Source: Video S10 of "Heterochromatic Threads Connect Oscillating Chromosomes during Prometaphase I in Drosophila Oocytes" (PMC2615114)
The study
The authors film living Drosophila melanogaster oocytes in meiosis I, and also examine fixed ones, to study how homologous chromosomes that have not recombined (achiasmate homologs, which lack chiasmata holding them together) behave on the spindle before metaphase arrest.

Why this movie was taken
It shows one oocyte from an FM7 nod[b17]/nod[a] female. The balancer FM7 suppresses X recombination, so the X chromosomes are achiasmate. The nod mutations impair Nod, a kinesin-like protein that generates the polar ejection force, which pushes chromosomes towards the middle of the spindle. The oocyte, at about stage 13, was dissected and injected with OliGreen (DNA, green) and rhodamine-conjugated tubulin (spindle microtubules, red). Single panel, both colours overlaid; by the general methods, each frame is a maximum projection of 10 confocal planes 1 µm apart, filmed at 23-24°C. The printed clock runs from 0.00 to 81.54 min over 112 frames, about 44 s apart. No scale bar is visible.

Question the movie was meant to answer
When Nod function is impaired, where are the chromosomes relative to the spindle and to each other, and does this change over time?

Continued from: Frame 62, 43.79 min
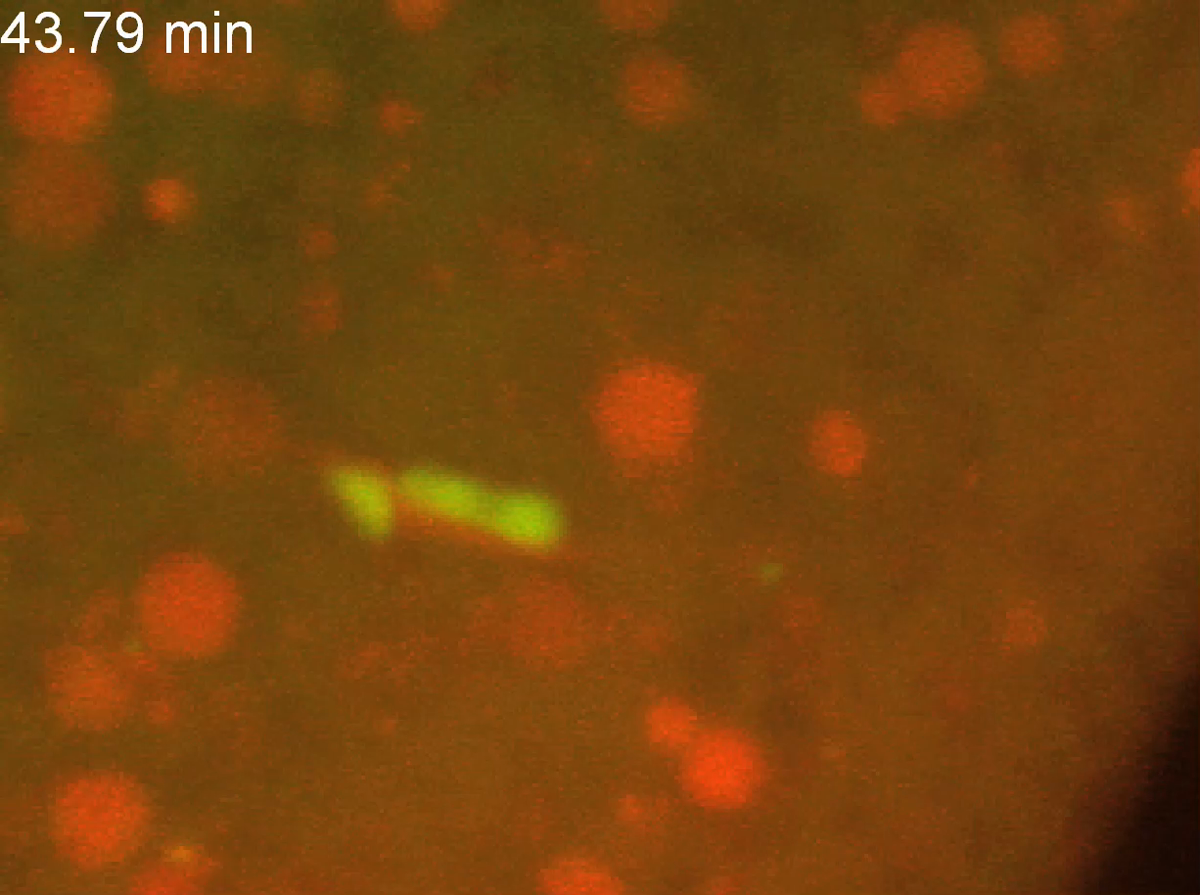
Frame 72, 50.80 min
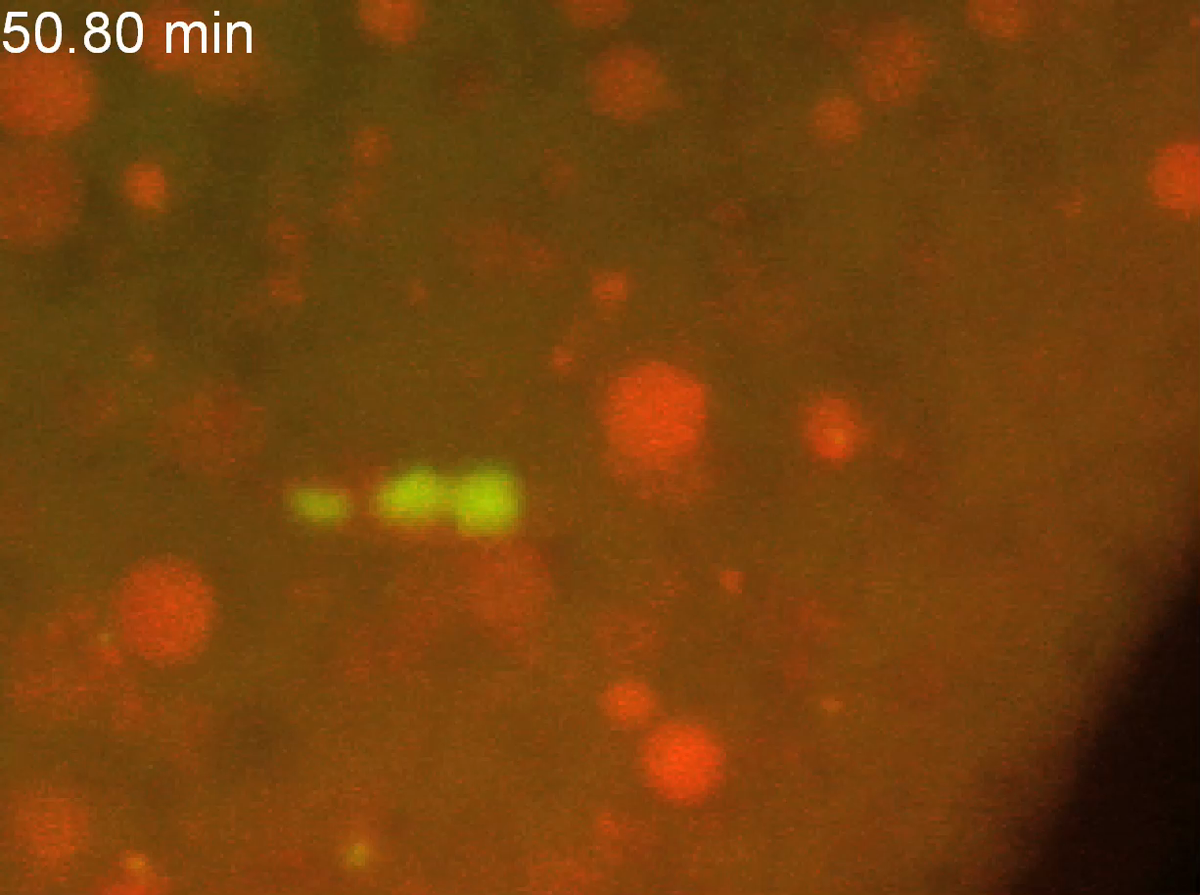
The clump near the long-occupied pole has come apart, and the presumed X that joined it appears to be crossing the midzone again. The clump first stretched along the spindle, by 47.29 min. By 48.69 min only a smaller body remained at the pole, and the lobe of the main mass facing it had gained a bulge. Between 49.40 and 50.10 min the extra OliGreen signal moved from that lobe to the far one, which is now the larger. This is what an X passing over the presumed autosomes would do, although it cannot be seen as a separate body. Contact with the polar partner therefore did not hold the pair together. Rhodamine-tubulin still bridges the gap to the polar body, while the spindle has swung slightly.

The tiny presumed fourth chromosome has left the spindle. It stays visible frame after frame with little loss of brightness as it turns away from the opposite spindle tip, passes beside the spindle and travels far into the cytoplasm. Weak Nod could leave so small a chromosome poorly held, because little opposes its movement off the pole. A stained particle cannot be excluded, since similar specks lie elsewhere, but this one started on the spindle beside the other chromosomes.

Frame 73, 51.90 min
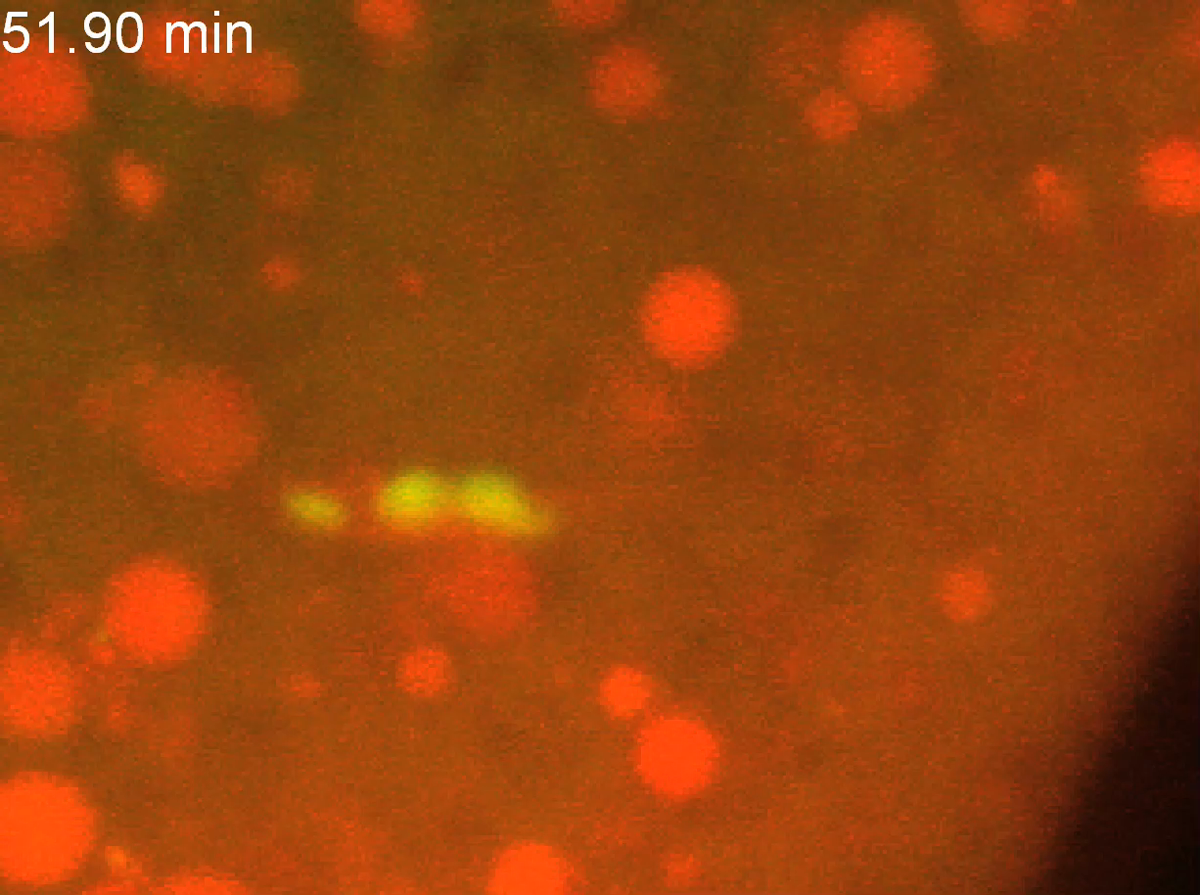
Chromatin is being drawn out of the main mass toward the pole opposite the polar body, so the unlinked chromosomes may again be heading for opposite half-spindles. In about a minute, the enlarged lobe on that side has extended a tapering arm that is still joined to the mass and angled slightly off its axis. A narrow leading end fits a chromosome pulled by its kinetochore along a microtubule bundle, with its arms trailing, but the kinetochore is not labelled.

The arm resembles the one seen at 23.96 min, which later detached. It comes from the lobe that had just gained chromatin, so it is probably the presumed X completing its second crossing of the midzone. It looks too large for a fourth chromosome, though a stretched autosomal bivalent would also fit. The polar body has tilted slightly but stays at its pole, so the two sides again move independently. The rhodamine signal rose across the cytoplasm and the focus shifted, so I read no change in spindle microtubules.

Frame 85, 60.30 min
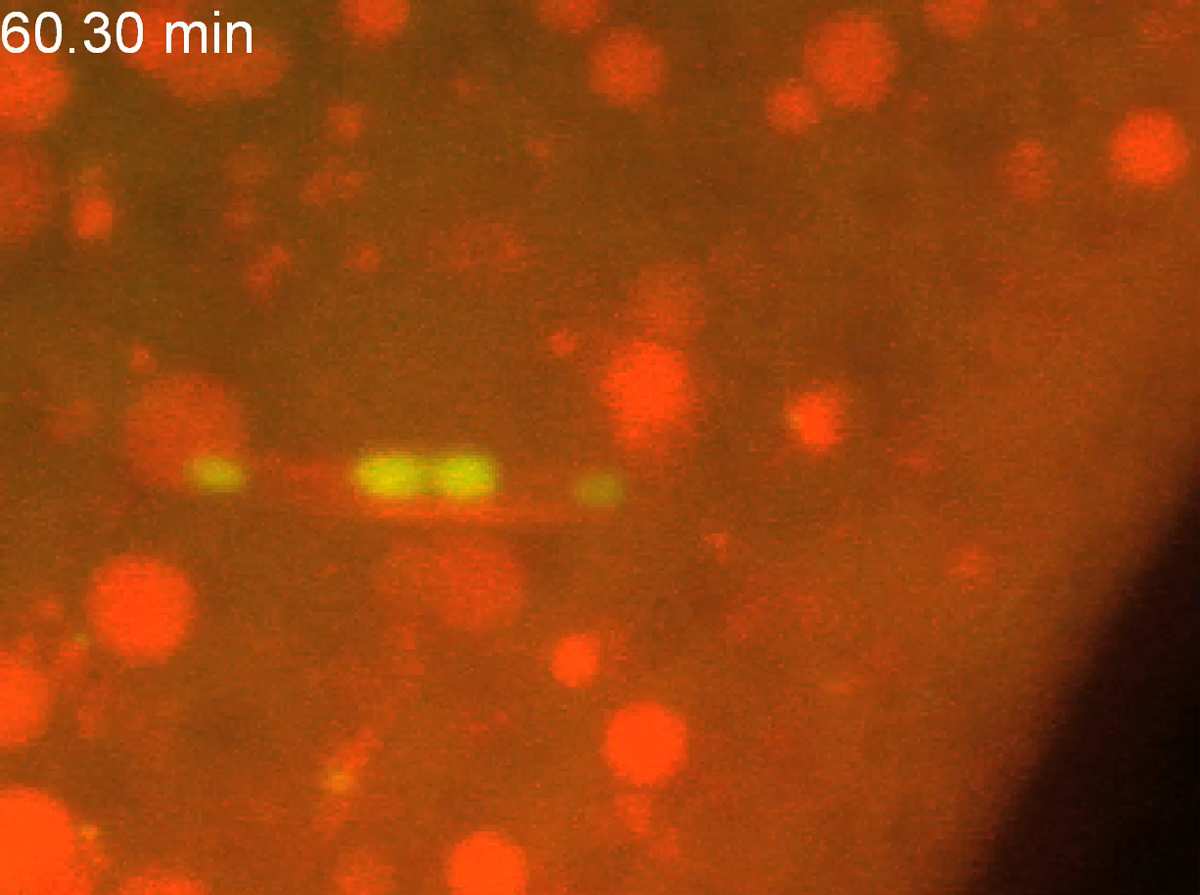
The two presumed X chromosomes now face opposite poles, with the presumed autosomes between them. The stretched arm thinned to a neck by 53.30 min and detached by 54.70 min, as a body with roughly half to two-thirds the OliGreen signal of the polar one. It could be deeper, or the polar body could include a fourth chromosome. It then hovered at a similar distance from the main mass before moving farther out by 60.30 min. On the other side, the polar body's gap with the mass widened, much of it between 56.10 and 57.50 min, again out of step with its presumed partner.

The mass keeps its two near-equal lobes after the arm has left, each a bit over a third of the signal, as expected of two autosomal bivalents. Rhodamine-tubulin bundles run past the mass toward both outlying bodies. The growing span between those bodies could mean stronger poleward pulling or spindle lengthening; without marked poles I cannot separate them.

The presumed fourth chromosome that left the spindle, after one frame out of view near the edge of the field, now carries a streak of rhodamine-tubulin reaching from it toward the spindle. It may be gathering its own microtubules, or moving along existing ones.

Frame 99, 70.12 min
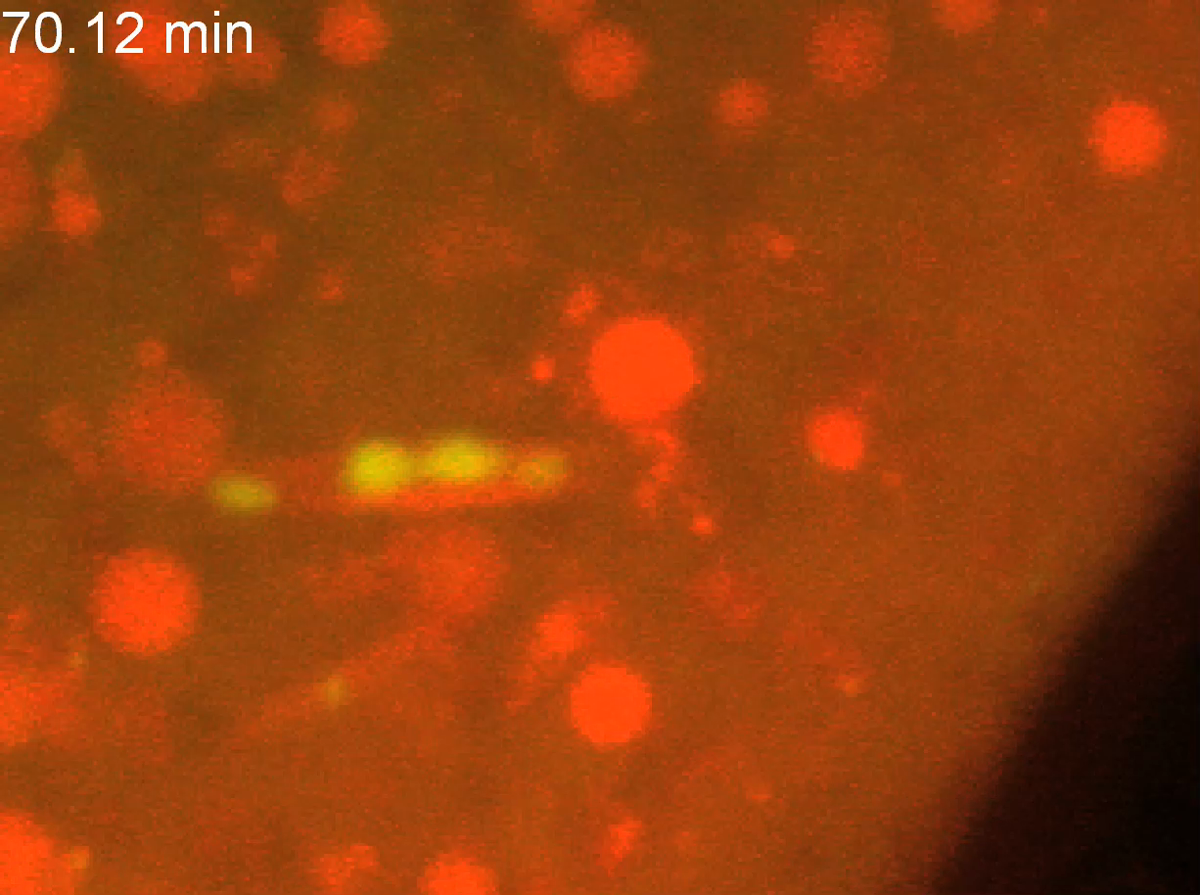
The pulls on the two presumed X chromosomes reversed again, this time largely in step. The long-displaced polar body moved quickly inward by 61.71 min while its presumed partner stayed out. Both then spread apart until 67.32 min, when the distance between them had grown by more than half and the partner lay beyond the clearly labelled spindle tip. Within about 1.5 min both came back by similar amounts, and the partner now touches the main mass. Independent switching alone does not easily explain this symmetry: spindle lengthening and shortening could have carried both, although chance coincidence remains possible.

The mass's two lobes also drew slightly apart and partly closed up again without detaching, as expected of autosomal bivalents on shared microtubules.

Away from the spindle, the presumed lost fourth chromosome now sits within a thin rhodamine-tubulin streak that tapers away on both sides of it, and it moves back and forth along that axis. This looks like a small bipolar array of its own, as chromatin can organize microtubules without centrosomes here, although a stained particle moving on a microtubule bundle is not excluded.

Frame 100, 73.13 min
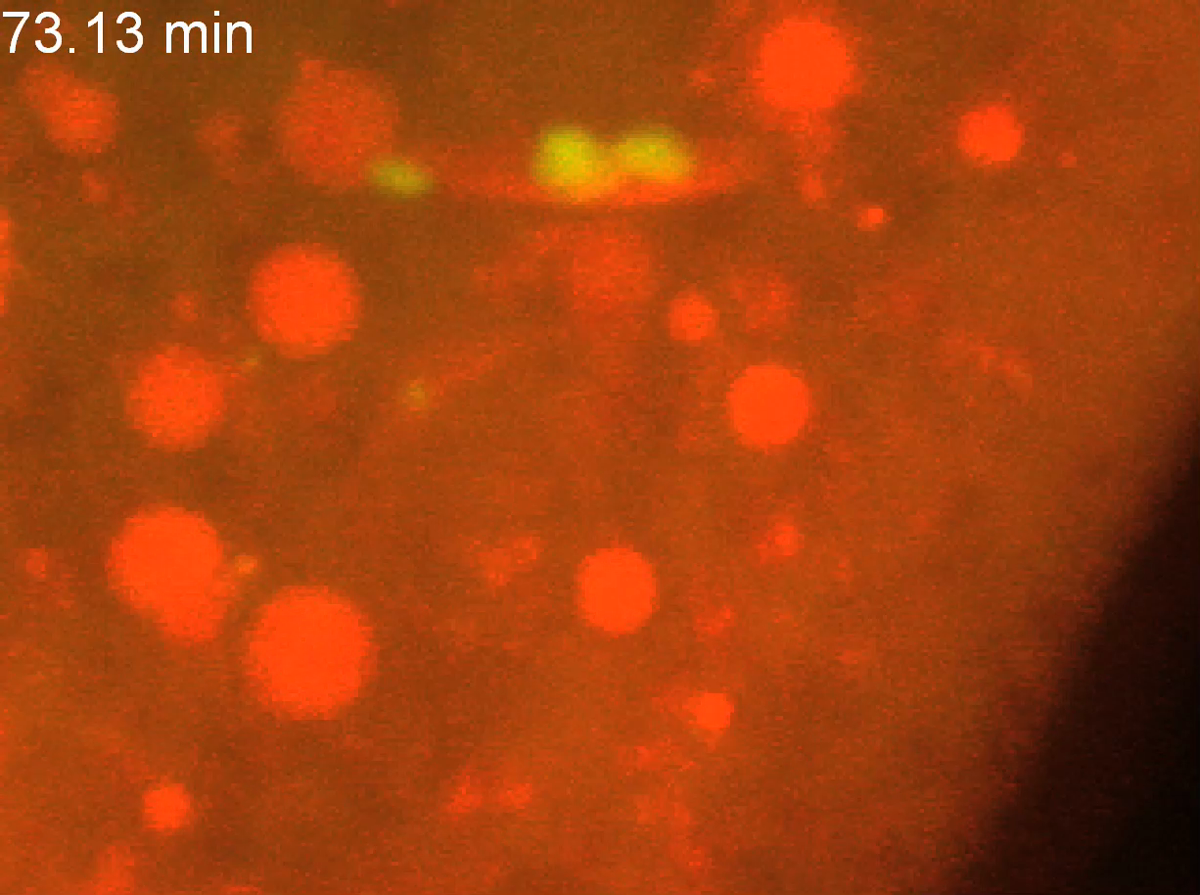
The presumed X partner has returned fully to the presumed autosomes and is probably crossing them again, while the long-displaced body stays near its own pole. The synchrony seen between about 62 and 69 min has therefore ended. The partner can no longer be told apart, but the lobe of the mass nearer the polar body is now larger and brighter than the other, although the two were nearly equal before. So the partner probably lies over the near lobe, past the midzone; the three minutes without images hide how it got there. Relative to the surrounding yolk, the polar body hardly moved, but the two-lobed mass shifted away from it toward the other pole, widening the gap. The lobes travelled together, as expected of two autosomal bivalents on shared microtubules. Rhodamine-tubulin still spans the gap, and its visible tip beyond the mass reaches slightly farther out.

Away from the spindle, the presumed lost fourth chromosome moved along its tubulin streak, away from the spindle, while similar specks stayed beside their yolk bodies. This favours movement on microtubules over passive drift, and the streak still reaches out from it, as a small spindle of its own would.

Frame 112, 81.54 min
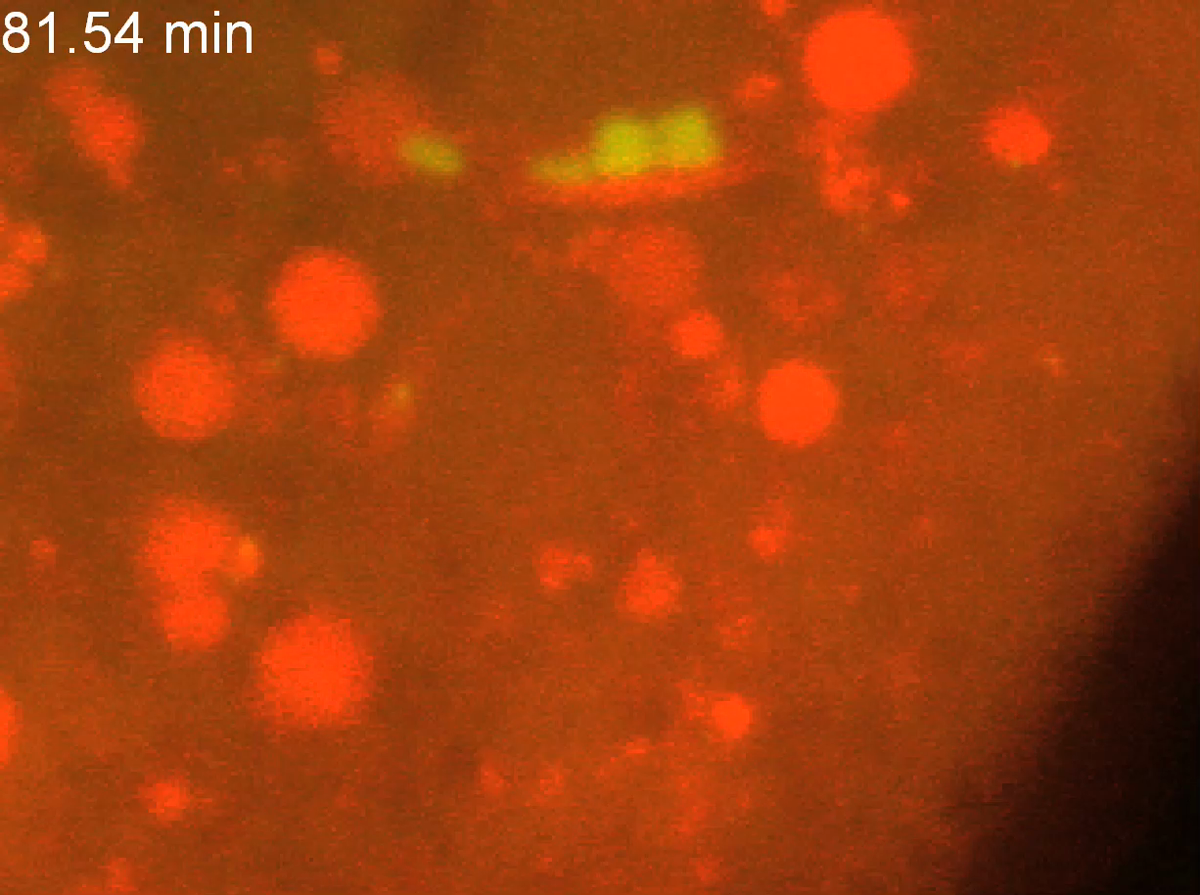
The presumed X partners end the movie on the same half-spindle. By 75.93 min a tapering chromatin arm emerged from the lobe that had gained chromatin, toward the long-displaced polar body, and by 77.3 min its tip came close. The arm then stalled, still joined to the mass, and the gap reopened somewhat. The arm is probably the X partner absorbed earlier, completing another crossing of the midzone; it is too large for a fourth chromosome alone. The mass's two lobes drew closer together, as expected of chiasma-linked bivalents held as a group.

Rhodamine-tubulin is now clear around the mass and arm but barely detectable out to the polar body, so its spindle attachment may be weakening, or its microtubules may be out of focus. Repeated movement without a stable balance fits the idea that impaired Nod leaves unlinked chromosomes off-center and their orientation unresolved.

The presumed lost fourth chromosome stays in the cytoplasm, with rhodamine-tubulin tapering away on both sides of it in several frames. This looks like a small bipolar spindle built around one chromosome, although OliGreen cannot prove that the speck is a chromosome.

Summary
The oocyte's acentrosomal spindle keeps the presumed autosomes near its middle while the presumed X chromosomes, lacking chiasmata, move separately. At 0 min most chromatin is central, with a lobe toward one pole. Between 7.7 and 13.5 min three bodies come to lie in a row on one half-spindle, holding about half of the DNA signal, probably more than the X and fourth chromosomes can supply; two rejoin the main mass by 17.65 min. Another body leaves toward the opposite pole by 25.36 min and returns by 32.57 min. It then slides along the flank of the mass, crosses the midzone by 37.47 min and joins the polar body by 40.28 min. That clump separates by 48.69 min, and the X appears to cross back. The presumed X chromosomes face opposite poles at 60.30 min, spread farther until 67.32 min, then move inward. One probably crosses a third time: at the end one body remains detached, and an arm points toward it. From about 25 min the mass is mostly two joined lobes, as expected of two bivalents held by chiasmata. Meanwhile a tiny presumed fourth chromosome leaves the spindle and ends in the cytoplasm with microtubules of its own. Poleward pulls probably go poorly opposed when Nod is weak, but repeated returns show that some restoring force remains.

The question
The movie answers much of it for this oocyte. With Nod impaired, presumed achiasmate chromosomes often lie away from the main mass, toward one or both poles, and their arrangement keeps changing. Three bodies share one half-spindle at 13.45 min, a clump sits on that side at 43.79 min, single bodies lie on both sides of the mass at 60.30 min, and at 81.54 min one body and an arm are on the same side. Excursions alone do not set this oocyte apart. In three FM7/X movies from the same study, chromatin also leaves the mass and returns, and a published commentary describes such back-and-forth movement, sharing of one side, and DNA threads linking partners as normal achiasmate behaviour (PMC2631148). Each of those three ends with its chromatin gathered in one mass; here one body is still detached after 81 min and a small one has been lost. That fits a role for Nod in holding chromosomes near the middle, but the movies start at different stages, and one oocyte is too few to prove it. OliGreen cannot identify X or fourth chromosomes or show thin threads.

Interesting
First, a tiny OliGreen body, first clear near a spindle pole at 32.57 min, leaves the spindle at about 43–51 min and later sits in a tapering tubulin streak that extends to both sides. It is probably a lost fourth chromosome organizing a small bipolar spindle. I am fairly sure it is one object throughout, except for a brief loss near 52 min, and moderately sure it is a chromosome. A fourth-chromosome probe in the same oocyte fixed after filming, plus histone labelling, would test it.

Second, one body is near the same pole in most of the movie while its presumed partner crosses the midzone, once visibly and probably twice more. Its kinetochore attachment may be more stable, or the half-spindles may differ. I am fairly sure of the asymmetry but not that it is one chromosome throughout; tagged X and fourth chromosomes with a kinetochore marker would test this.

Third, the outlying bodies spread and returned nearly together around 61.7–69 min, after moving out of step. Spindle lengthening and shortening could couple them, but chance is possible, so my confidence is low. Labelled poles and tracking in many oocytes would separate spindle-length changes from kinetochore movement.

